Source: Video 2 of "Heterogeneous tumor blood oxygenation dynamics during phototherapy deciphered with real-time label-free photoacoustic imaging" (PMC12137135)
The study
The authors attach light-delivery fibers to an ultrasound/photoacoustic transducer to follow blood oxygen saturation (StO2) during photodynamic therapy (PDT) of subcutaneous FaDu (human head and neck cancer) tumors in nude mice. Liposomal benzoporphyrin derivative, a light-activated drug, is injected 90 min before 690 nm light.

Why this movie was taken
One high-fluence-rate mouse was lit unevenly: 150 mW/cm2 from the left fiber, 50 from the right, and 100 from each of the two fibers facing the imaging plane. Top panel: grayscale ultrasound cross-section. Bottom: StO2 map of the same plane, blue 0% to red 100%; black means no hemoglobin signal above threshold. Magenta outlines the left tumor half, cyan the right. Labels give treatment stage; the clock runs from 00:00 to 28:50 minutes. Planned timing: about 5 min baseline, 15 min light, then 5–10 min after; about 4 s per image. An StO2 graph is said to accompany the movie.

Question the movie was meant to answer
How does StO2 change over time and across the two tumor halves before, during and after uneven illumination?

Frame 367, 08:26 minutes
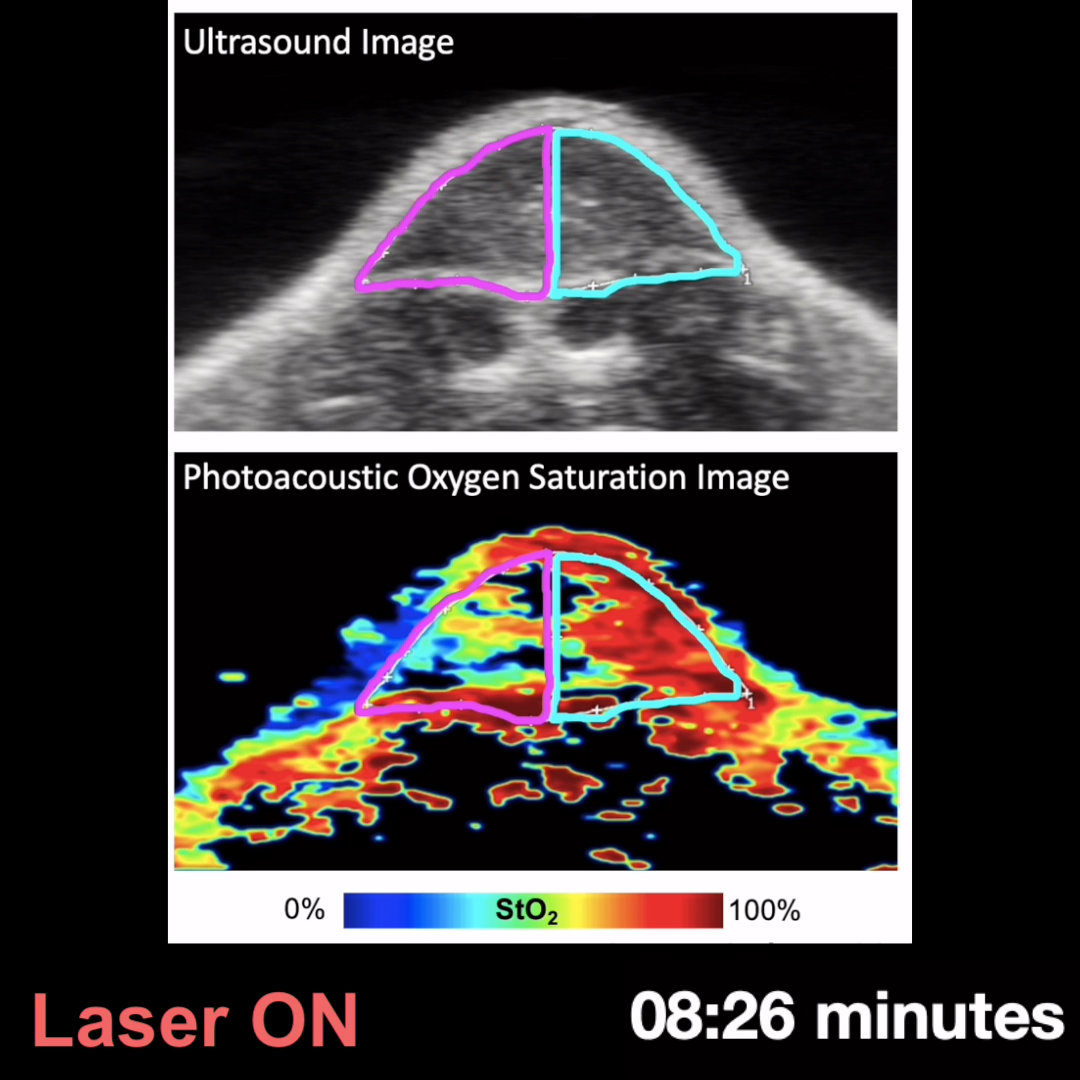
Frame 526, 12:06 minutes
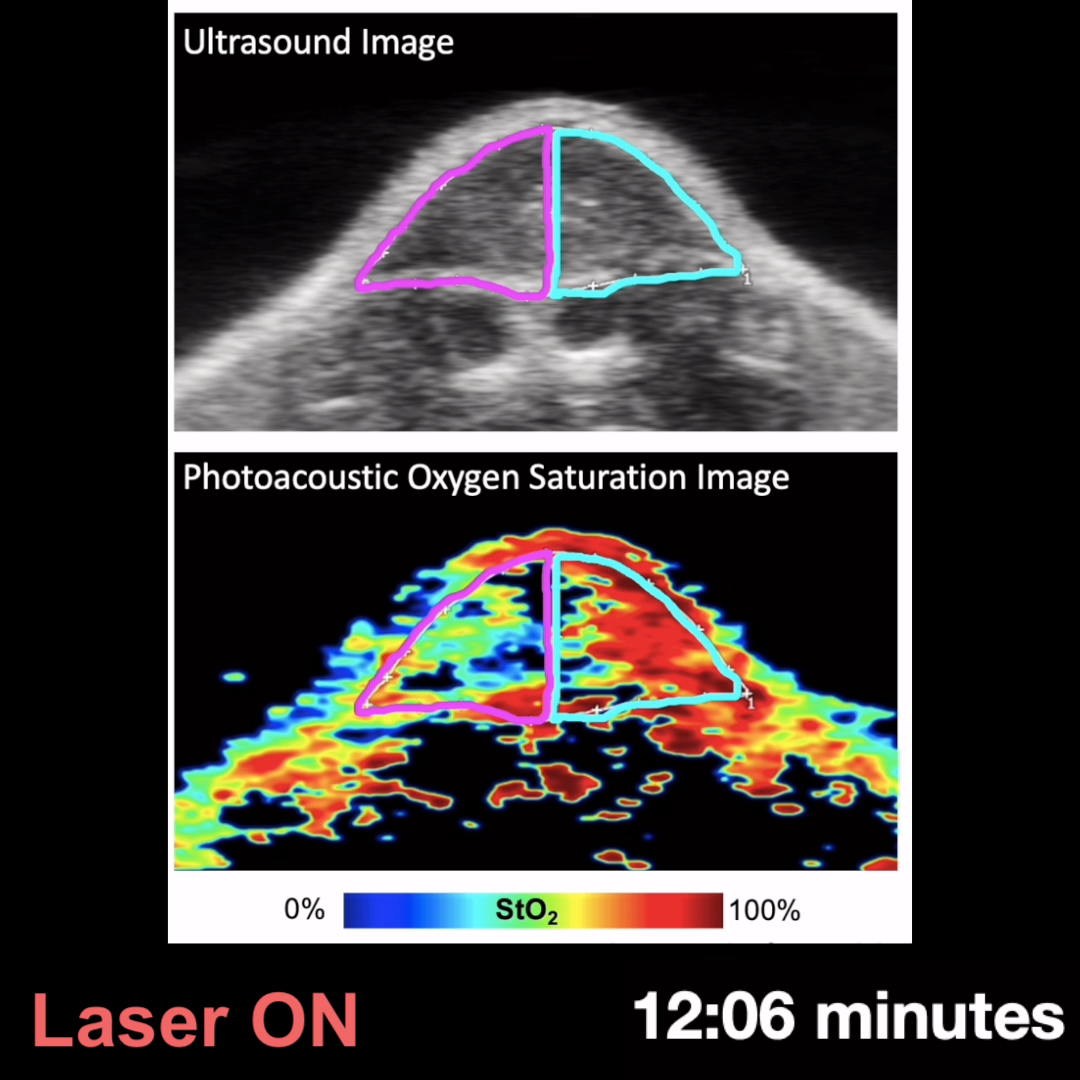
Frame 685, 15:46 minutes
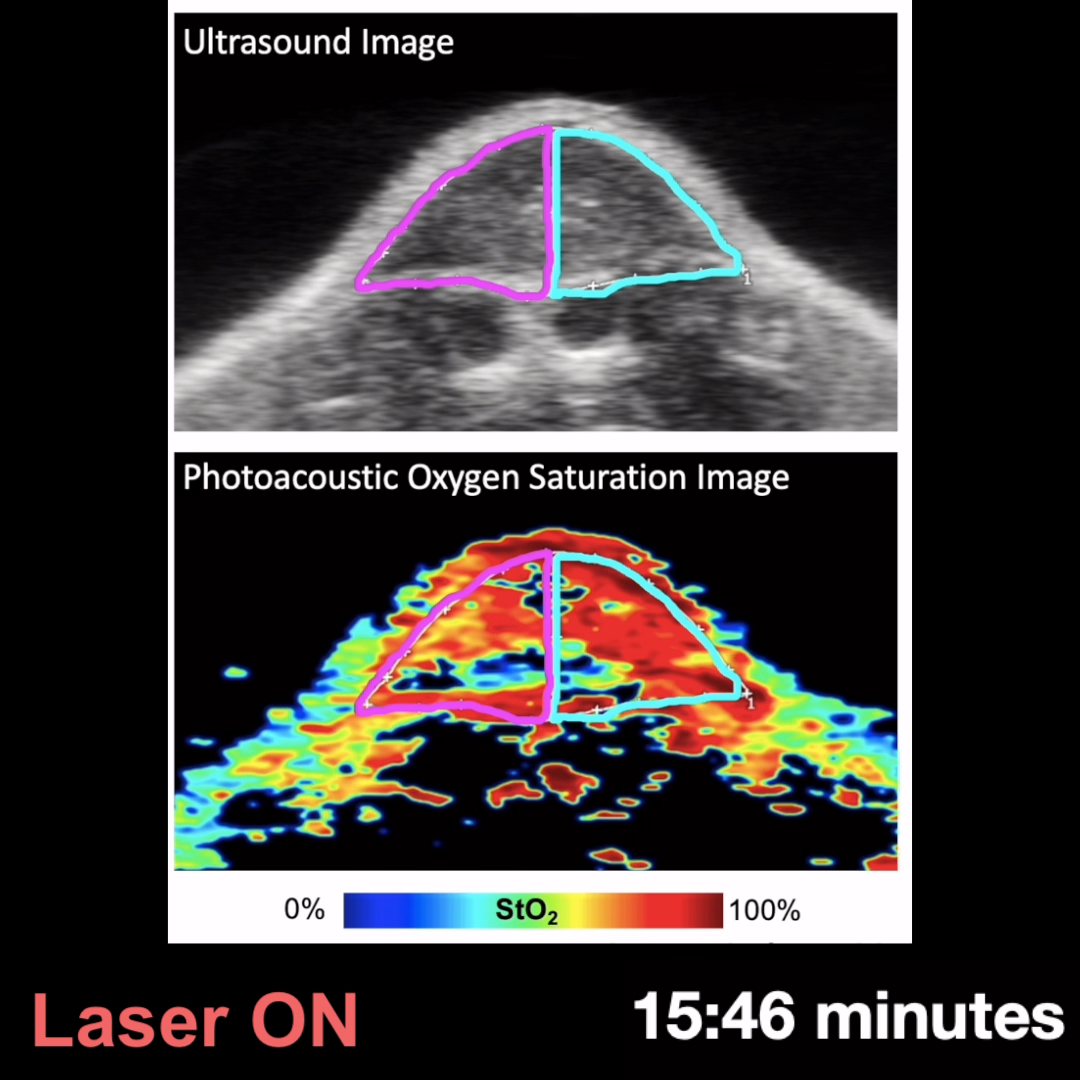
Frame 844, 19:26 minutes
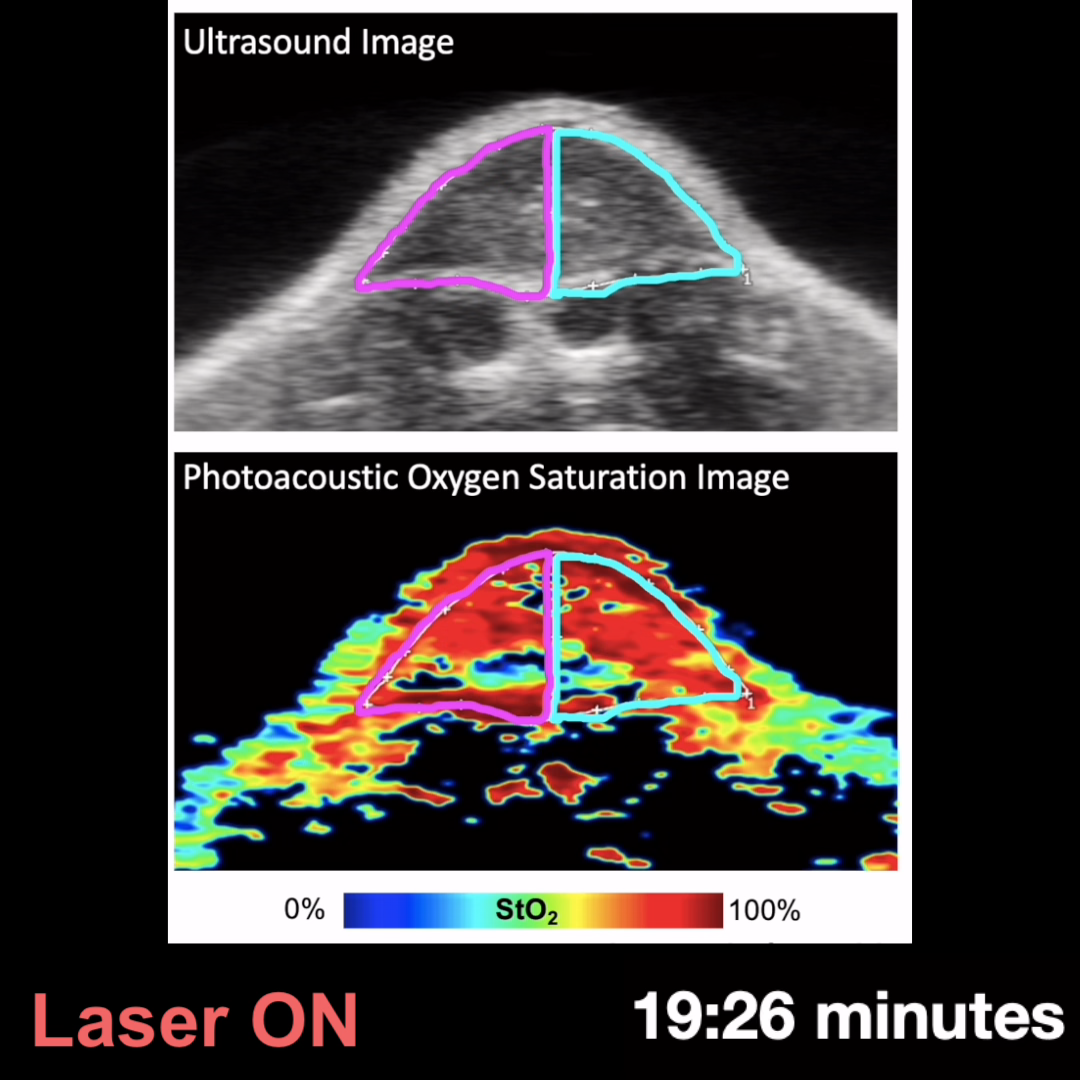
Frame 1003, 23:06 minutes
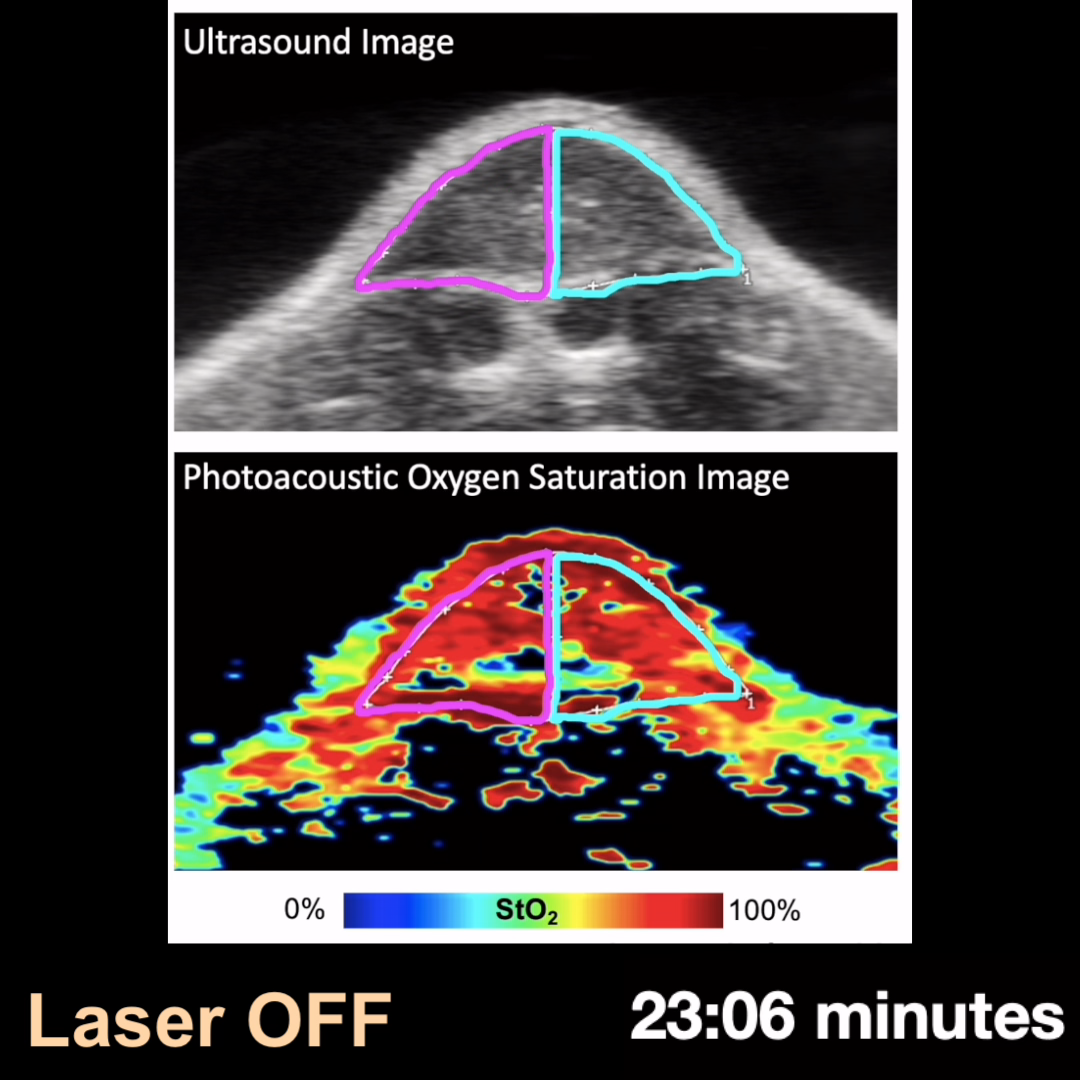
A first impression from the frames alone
The left half reoxygenates while the treatment light is still on. Frames: by my color-scale estimates the left half falls to about 42% near 09:40–10:40, then climbs to about 80% by 19:26 with the laser label still on. Light-off adds only a few points and gives no large rebound. Established: photodynamic chemistry consumes oxygen only while active drug and light are both present, and drugs of this kind photobleach. Inference: most light-driven oxygen use in this half had probably ended before the light did, so the later part of the dose may have done little there. Increased flow, or reduced respiration by injured cells, would give the same StO2 curve. StO2 alone cannot separate these three, and they have opposite meanings for treatment (drug spent, tissue reperfused, or cells dying).

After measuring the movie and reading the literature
Left tumor half regains oxygen before light stops
During light therapy in one mouse, blood oxygen in the brightest-lit half of a tumor fell by more than half within about five minutes and then recovered most of the way while the light was still on; the authors already plot this and call the turning point the end of active therapy.

What would settle the cause is missing: drug fluorescence, blood flow and dark pauses during the light were not recorded, and this is one mouse. The oxygen curve itself is real.

In the half nearest the strongest fiber, blood oxygen saturation fell from 94% before light to 40% about five minutes after light-on, then rose to 79% before light-off and 86% afterwards. A fixed set of always-visible pixels gives the same curve, and the tissue moved only before the light. Of 86 left blocks, 90% turned before 15 min, and the median block had regained 81% of its loss at light-off. The lowest rows lagged: they stood at 59% when the light stopped and rose afterwards.

Light-off acts as a single dark pause. Light-on produced a 6.5-point drop within seconds; at light-off no upward step exceeded 1.3 points, and ordinary fluctuation reached 2.7. An injected 3-point step was recovered, a 1-point step was not. In the left half as a whole, therefore, the light-driven oxygen deficit was below roughly 40% of its starting size. Extra flow would hide a larger consumption, and the right half's smaller onset drop allows no useful limit. Short fits show faster rise after light-off in parts of the left and in the right half, which also weakens the claim.

I had read the inward order of turning points as a sign of drug use by cumulative light. I withdraw that: the fall has the same order, half-recovery does not, and the less-lit inner right side recovered half its loss sooner. The paper's other high-rate tumor went from 82% to 12% and regained only to 17% by light-off, so the large recovery repeats in 0 of 1 other movies.

Spent drug, returned flow and reduced respiration remain open. Published work with this drug argues against complete loss: its concentration did not change at lower fluence, and singlet-oxygen signal fell only 14–37% after a similar exposure. Retained lectin-labelled vessels on the left and a transient dip in hemoglobin-positive area in the inner left fit a flow contribution.

The finding is not new. Fig. 6b plots this curve, and for the Fig. 3 tumor the authors infer 'cessation of photodynamic action, possibly due to unavailability of the PS'. An earlier rat-liver study recorded a similar upturn, apparently before light-off (timing is my arithmetic). Only the on/off step limit is left as an addition.

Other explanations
1) Reperfusion or raised flow as main cause, about 0.4. For: retained lectin perfusion on the left; hemoglobin-positive area in the inner left half 0.88, 0.73 at 10 min, 0.94 at 15; quickest recovery at 13.5–15 min, 9 %/min, alongside skin and upper left; half-recovery not ordered by light. Against: black area is a threshold proxy for hemoglobin; other left columns dip little; full-strength photochemistry should still leave a light-off step unless flow is much higher.
2) Lower respiration by injured cells, about 0.1. Nothing measures it; alone it does not remove the light-driven step.
3) Motion, display or segmentation artefact, <0.03: fixed pixels, steady ultrasound and the authors' own trace agree.
4) Optical interference from 690 nm light or BPD, <0.05: light-only group flat.
5) No rebound because vessels are shut: plausible in the other movie (about 17% at light-off), unlikely here at about 80%.

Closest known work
Nearest: PMC12137135 (the source; opened): same curve and nearly the same interpretation. Left as new: only the on/off step bound in one half of one mouse.
PMC2364783 (passages opened): hemoglobin saturation by fiber in rat liver PDT; at 2.5 mm, 100 mW, 1 h interval, minimum 12% at 5 min and 31% at 15 min after laser on. 50 J at 100 mW lasts about 8.3 min, so the turn came before light-off (my arithmetic). Differs: other drug, normal liver, point measurement.
PMC12946672 (passages): vessel sO2 rarely recovered at 100 mW/cm2; opposite outcome.
PMC6952881 (passages): BPD and oxygen did not vary during BPD PDT; against drug depletion.
PMC12828777 (passages): singlet-oxygen counts down 14–37%, BPD, 690 nm, 15 min.
PMC12433272 (passages): low-dose ALA light raises flow and oxygen in mouse skin.
PMC3356280 (passages): smaller PDT flow loss in tumors of nude than C3H mice.
PMC2364154 (passages): oxygen may recover shortly after ALA-PDT light ends.
Cited there but not read: Curnow 2000, Woodhams 2007.

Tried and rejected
Motion: rejected. Changing pixel coverage: rejected by always-valid pixels. Coverage as hemoglobin volume: suggestive only. One-sided linear step test: null SD 1.7 in the left half, too noisy; replaced by a two-sided detector with injected steps. First pass on the other movie sampled wrong colour-bar rows and gave no numbers; corrected in a check. Per-pixel trough map ran out of memory; block version in a check. Trough order as evidence of cumulative-light drug loss: withdrawn, because the fall has the same order and half-recovery does not. The other movie's light-off maximum (2.8 at 21.06 min, null max 2.7) came about 1 min after the label and barely exceeds its null; not counted as a rebound.

